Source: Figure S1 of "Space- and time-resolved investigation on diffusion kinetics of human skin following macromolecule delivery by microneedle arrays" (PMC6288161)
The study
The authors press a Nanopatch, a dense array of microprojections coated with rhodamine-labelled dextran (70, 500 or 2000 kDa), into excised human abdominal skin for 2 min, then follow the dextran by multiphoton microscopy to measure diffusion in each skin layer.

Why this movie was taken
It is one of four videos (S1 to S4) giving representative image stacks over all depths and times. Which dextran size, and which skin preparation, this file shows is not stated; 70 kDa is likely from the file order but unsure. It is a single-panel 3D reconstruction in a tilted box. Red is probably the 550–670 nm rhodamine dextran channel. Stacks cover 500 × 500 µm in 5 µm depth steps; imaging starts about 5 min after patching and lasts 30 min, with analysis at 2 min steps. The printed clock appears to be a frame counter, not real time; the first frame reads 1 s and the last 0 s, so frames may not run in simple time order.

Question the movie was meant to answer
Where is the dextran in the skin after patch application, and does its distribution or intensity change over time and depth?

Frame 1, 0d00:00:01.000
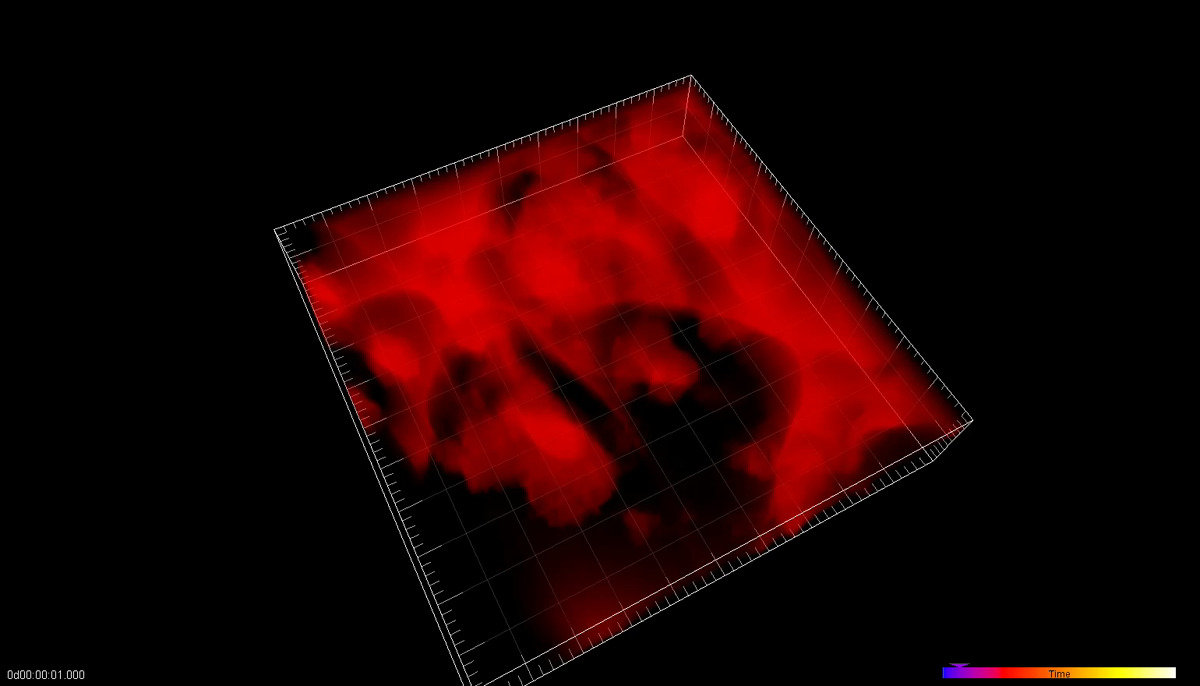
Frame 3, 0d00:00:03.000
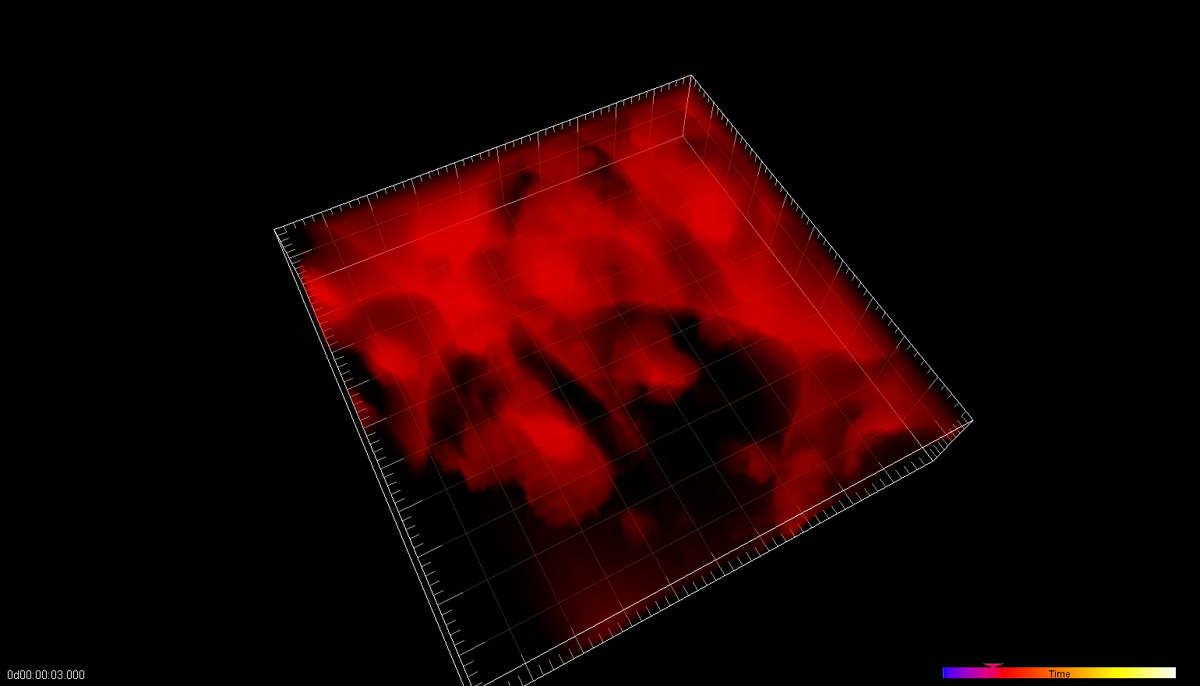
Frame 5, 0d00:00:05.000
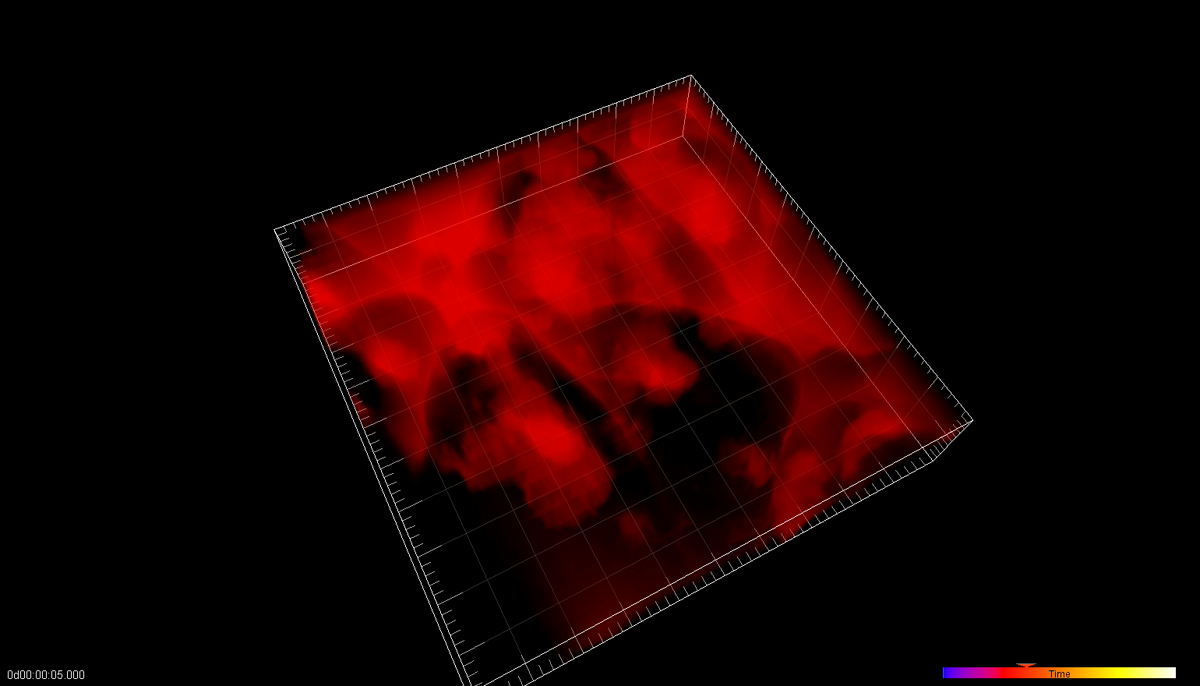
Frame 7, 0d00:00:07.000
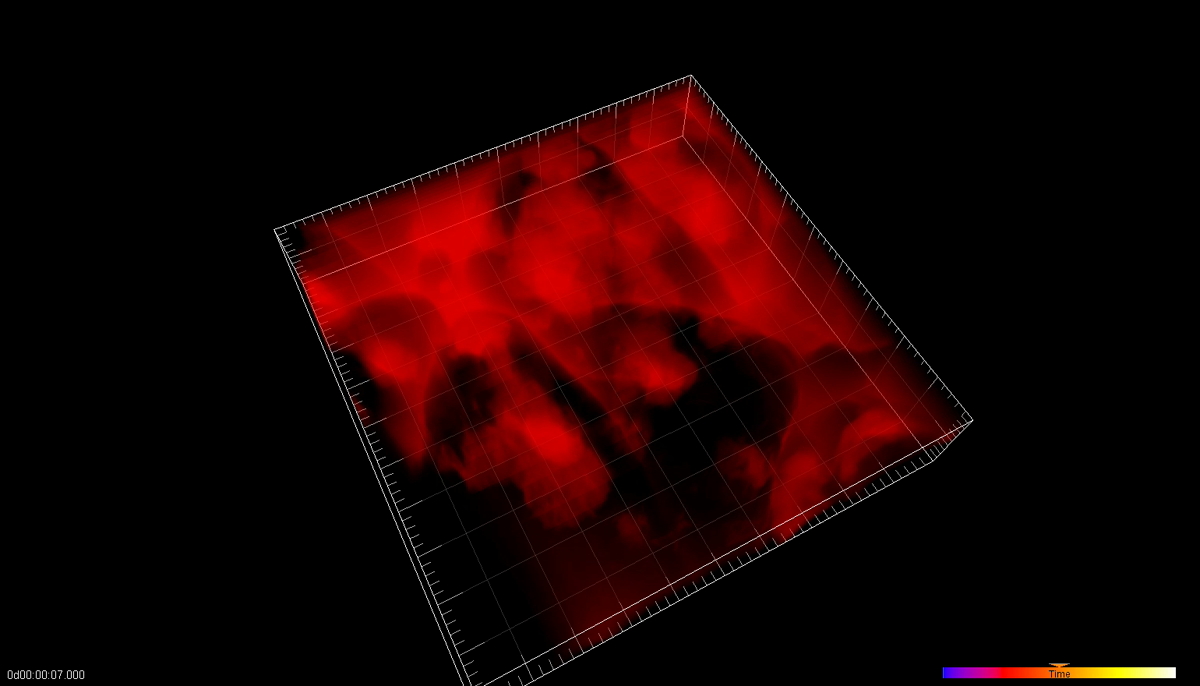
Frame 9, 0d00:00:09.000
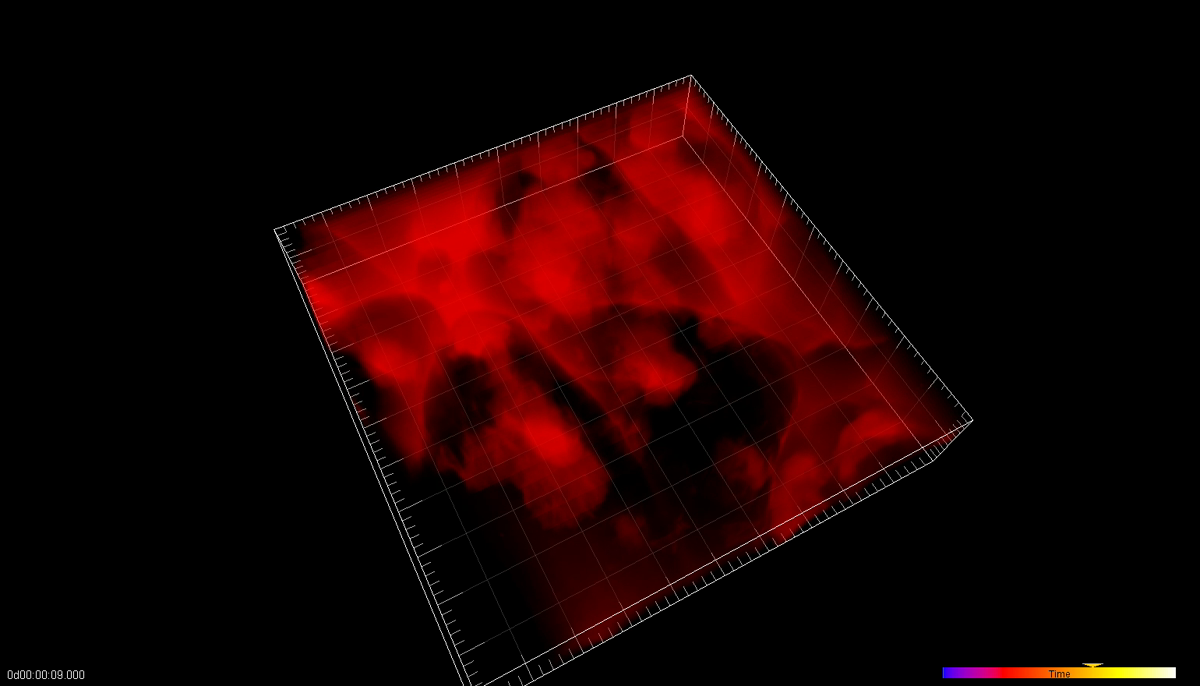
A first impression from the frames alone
Dextran leaves the sheet as a travelling front that has not stopped at the end. Seen: the sheet dims first at the near corner, and each stretch farther along then dims in turn through clock 14. Tissue already emptied changes little, and bright tissue ahead of the front stays bright. Established: bleaching acts wherever the laser scans, and diffusion from a thin deposit lowers it from its edges with gradients that flatten. Inference: skin recovering from compression, swelling or tilting brings unlabelled tissue into the imaged depth, or a film of dextran fluid on the surface retreats by drying, draining or absorption. According to the earlier notes, a companion recording shows tissue signal replacing the sheet at the same pace. If so, a fixed-position intensity curve here would mix movement with diffusion and bias a fitted diffusivity.

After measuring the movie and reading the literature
Rising skin may displace surface dextran
In one piece of punctured human skin, a layer of red dextran disappears as a moving edge over about half an hour while skin signal fills the same area slightly earlier, so some of the loss may be moving skin pushing fluid aside and not diffusion.

What cannot be tested comes first. The movies are projections of one specimen; the height of the skin surface is not available, so cause stays inferred, and there is no independent replicate.

The observation itself holds. In clock order, the red sheet beside the empty territory does not fade all at once. Half-loss comes near clock 2.5-3 at the near corner and near clock 10 far along. The order has the expected sign in 11 of 11 strips of this movie, strongly in 7, and strongly in 11 of 11 strips of the red top view. The farthest region is still falling at the end. Other bright dextran in the same frames is level, which rules out global bleaching or rescaling as the main cause. The reader's wording needs narrowing: emptied tissue keeps fading slowly, tissue ahead fades a little, and a few rows fall out of order.

The green movies show skin signal filling the same zone in the same order. Filling precedes red loss in 33 of 33 blocks in the matched top views and 36 of 38 in the oblique views, though saturation exaggerates the lag and blocks are not independent. Pits visible at the start become covered by a smooth surface, and red remains in creases. Of ten dark holes or gaps, ten shrink and eight vanish; against this, two new dark areas open in the upper left.

The account I prefer (about 0.6) is that dissolved coating lay over uneven skin, and the skin surface moved up and flattened into that space, displacing it. Rigid tilt or drift (0.17) and drainage (0.15) remain live. Edge kinetics decide nothing, and my detrended timing test failed its own control.

The paper reports coating on the surface and in furrows, avoided flooded furrows and measured hole aperture. Fig. 4a shows one-sided darkening of surface dextran. Fig. 5 plots radius around holes against depth from a fixed zero, and Fig. 1 shows the fixed coordinates. I found no description of a moving edge or rising tissue; dissipation is read as diffusion. The fit compares fixed coordinates between stacks and takes absolute values, so movement could bias it, but whether it did is untested.

The nearest paper I opened shows porcine skin rising, flattening against a wall and spreading during injection. Slow hole closure is also known. What is left is a caution about this dataset, not a new mechanism. Surface-aligned raw stacks would settle it.

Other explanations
1. Film drains, dries or is absorbed without skin motion: about 0.15. For: surface coating and flooded furrows are reported; red remains in creases. Against: green surface covers earlier pits; 10 of 10 holes shrink; green changes before red. Not tested with a sealed surface.
2. Stage or focus drift, or rigid tilt/settling of the sample, with no tissue response: about 0.17. For: loss on the right while the far-left edge gains red; mostly leftward shift; new dark areas in the upper left. A rigid tilt would also bring the surface up in order. Against: hole closure and non-uniform shifts. Not separable without z stacks, and can coexist.
3. Diffusion or dilution from the sheet as main cause: about 0.05. For: square-root time fits comparably; slow residual fading. Against: does not explain covered pits or tissue filling first.
4. Bleaching, laser decline or display scaling: about 0.02. Against: left half and upper-left red stay level.
5. Dye absorbing green light, which returns as dye leaves: about 0.01. Against: green rises before red falls, and pits become covered, not revealed.

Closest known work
Nearest for the physical event: PMC6137045 (opened, passages): OCT of porcine skin during hollow-needle injection; the surface rises to the needle base, flattens there and spreads laterally. Same: deformable skin surface meeting a flat wall and spreading. Differs: driven by injected fluid; no dye film, no diffusion fit.
PMC6288161 (opened): the same experiment; reports surface/furrow coating, dissipation, hole-aperture measurement. Differs: does not describe edge or surface motion.
PMC7075281 (opened, passages): microneedle channels in ex vivo porcine skin shallower at 4 h, almost resealed at 24 h. Same: closure. Differs: slower; no surface film.
PMC3543396, PMC5559509 (not opened; openings only): sample movement is a known artefact of two-photon time-lapse.
What is left as new: an ordered film retreat with tissue filling just ahead of it, in one patched human skin specimen, in a dataset analysed as diffusion.

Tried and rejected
Linear versus square-root kinetics: S1 R2 0.94 vs 0.91-0.92, S2 0.98 vs 0.99, S3 0.93 vs 0.90-0.91; does not discriminate. Detrended red/green timing: control failed. Optical flow in S1: erratic on blurred red, not used. S4 edge speed: poor fit (R2 0.69), top view already filled. S2 minus S4 parallax as a measure of rise: small and unvalidated. Repeated clocks (S2 at 10; S3 at 0, 8, 11) dropped. Seven literature searches found no paper on surface movement during microneedle dextran imaging; the search covers titles and abstracts only.

